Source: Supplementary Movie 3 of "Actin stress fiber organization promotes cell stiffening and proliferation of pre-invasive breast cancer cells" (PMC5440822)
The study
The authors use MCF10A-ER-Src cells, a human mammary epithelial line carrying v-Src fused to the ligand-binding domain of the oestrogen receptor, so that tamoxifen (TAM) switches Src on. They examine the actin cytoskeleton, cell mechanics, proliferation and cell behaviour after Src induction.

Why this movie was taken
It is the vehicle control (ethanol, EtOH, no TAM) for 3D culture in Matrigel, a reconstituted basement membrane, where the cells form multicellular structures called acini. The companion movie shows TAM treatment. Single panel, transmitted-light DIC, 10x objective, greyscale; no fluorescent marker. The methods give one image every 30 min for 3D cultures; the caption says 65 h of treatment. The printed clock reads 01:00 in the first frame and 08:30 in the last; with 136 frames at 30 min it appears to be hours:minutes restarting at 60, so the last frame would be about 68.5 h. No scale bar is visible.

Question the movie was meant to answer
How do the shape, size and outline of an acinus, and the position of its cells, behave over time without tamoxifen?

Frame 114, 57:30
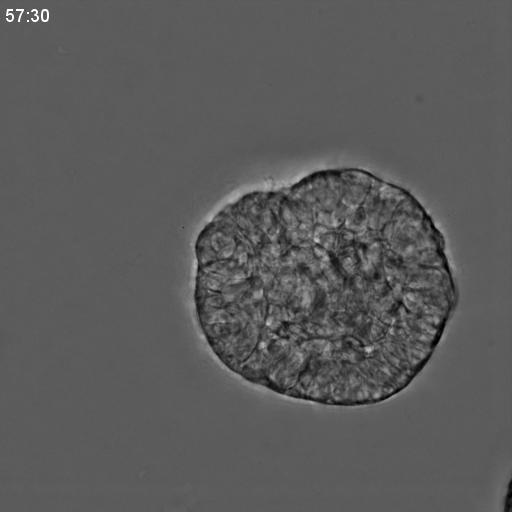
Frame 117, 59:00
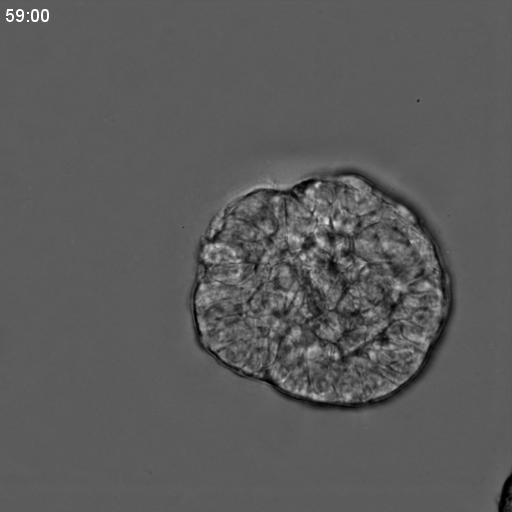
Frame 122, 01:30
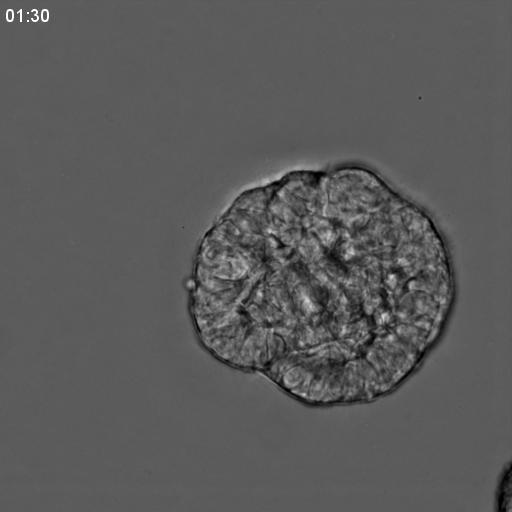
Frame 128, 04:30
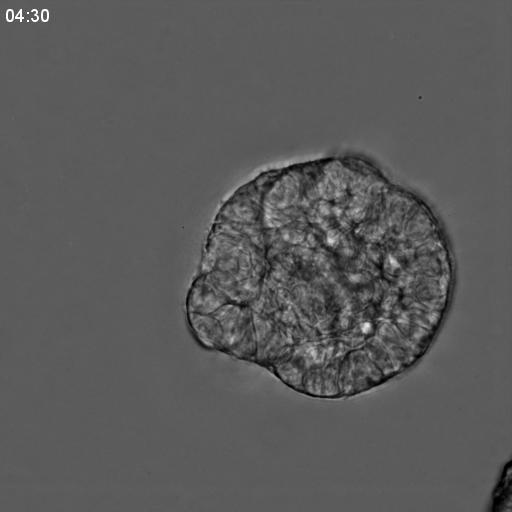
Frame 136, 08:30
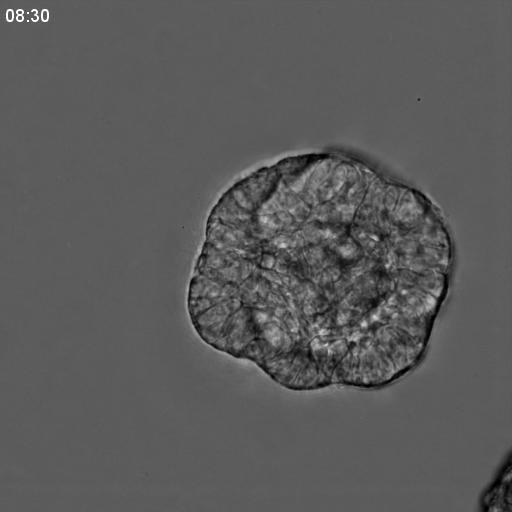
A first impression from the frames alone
Facing folds are briefly linked by a seam, as if the acinus were starting to divide into lobes. The lower fold appears at 59:00 and is still present at the end (about 9.5 h), longer than earlier folds, which mostly relaxed. At 02:30-04:30 (about 62.5-64.5 h) a continuous dark seam runs from the upper flank toward this fold, with cells aligned on both sides, and a multicellular lobe is set off on the side wall. An internal boundary joining two surface folds could be an early step in lobulation or cleft formation, which is unexpected for a control usually described as round. The seam partly breaks up by 08:30, so a changing contact or one lobe overlapping another in depth remains possible.

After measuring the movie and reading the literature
Control cell ball folds but isn't shown splitting
In one untreated ball of breast cells, a real slanting line runs inward from the upper surface late in the movie, but it was not found to lead to the fold on the opposite side, so an ordinary passing infolding is more likely than the start of splitting.

The test that would decide this, a stack in depth, cannot be run on a single DIC plane, and everything here comes from one control acinus.

That acinus is not a quiet sphere. Its projected area grows by about half, and its wall folds and relaxes: on the left for about 7 h, and at the top for about 32 h, perhaps as successive folds. The first reader picked out a lower fold from frame 117 and a seam joining it to the upper flank.

The lower fold is real, but its start falls on the largest focus jump of the movie (9.86 grey levels at the rim, median 1.45). A crease exists at 114-116 and then deepens from 3.7 to 7.8 px by frame 121, so the jump sharpened it rather than made it. It later shrinks to 3.7 px, and it does not outlast earlier folding.

The upper part of the seam is also real. It is darker than every control line in 5 of 20 frames, and from a point along it the upper flank is the best of 90 directions in 9 of 14 frames. Seen as depth below the outline, it slants inward and merges with the inner edge of the outer cell layer.

The link is what fails. From the same point, the lower fold is the best of 40 directions in 1 of 14 frames, with a median rank of 18, about chance. Against this, the path across the whole acinus ranks within the best 6 of 36 in 8 of 9 frames 123-131. It also ranks first at frame 116, before a seam is seen, and its darkness lies mainly in the upper third. A weak boundary is therefore not excluded.

I favour an oblique infolding of the upper wall (about 65%). Overlap in depth and growth as the cause are untested, and a turned or refocused older groove (about 15%) cannot be separated from it. Lobulation is about 12%. The one TAM acinus also shows internal arcs by about 4-12 h; 2 of 3 frames tested beat random paths.

The paper uses the movie only as the non-extruding control; no figure or legend examined describes such folds. The nearest paper, PMC2666639, notes a notch in a fixed normal MCF-10A acinus. PMC5954160 separates transient dimples from true clefts in salivary buds. What remains new is only the time course.

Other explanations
1. Early lobulation or dividing cleft: about 12%. Needs a continuous boundary (1 of 14 frames, a check: against), and persistence or matrix entry (cannot be run). For: whole-chord ranks 123-131, lower fold present at the end, side lobe. Against: lower fold shrinks 7.8 to 3.7 px; solidity stays in its earlier range, 0.976-0.988, though that measure is insensitive here.
2. Rotation or change of imaged depth bringing an existing groove or old lobe boundary into view: about 15%. For: large focus jump at 117, single plane, top notch disappears as seam appears. Against: no comparable focus jump at 123-124. Not separable from the main reading without a stack.
3. Refocus alone: about 4%. Against: crease at 114-116 and growth after the jump; seam 6-7 frames later.
4. Chance alignment of cell borders: about 4%. Against: upper line beats every control at 124-127 and 131. For: 15 of 20 frames do not.

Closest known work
Nearest: PMC2666639 (opened by search terms). A normal MCF-10A acinus with 'a notch or invagination' read as irregular surface profile. Same: notch in a non-transformed acinus of the parent line. Differs: fixed and stained, no time course. What is left as new: a time course of one control acinus with notches that come and go and an internal line for several hours; no new mechanism.
PMC5954160 (opened by search terms): salivary buds; authors exclude 'dimple-like structures, which occur through transient flexion of the outer epithelial layers' from true clefts, which they attribute to buckling. Same distinction; different tissue.
PMC3654908 (opened by search terms): 63 h movies of WAVE2-knockdown MCF10A acini becoming multilobular; control acini stop growing by day 5.5. Differs: knockdown, lasting lobes.
PMC10112963 (opened by search terms): mammary organoid buds flatten then cleft into elongating branches. Differs: true branching.
PMC3495770 (opened): MCF10A acini smaller and less aspherical than pre-malignant ones. PMC4493126 (opened): spherical MCF10A acini.

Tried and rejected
Checks gave no output; the path test was rewritten. Whole-chord cost rejected as proof of a link because the strong upper part drives it and it is first at 116; replaced by a test starting below the strong part, with the upper flank as positive control. Refocus as sole cause rejected. 'Lower fold outlasts earlier ones' rejected by the fold map. Solidity did not follow individual folds in this movie, although it fell to 0.895 in the TAM movie. A claim that the dark/bright asymmetry proves overlap was dropped: it is absent in some frames.

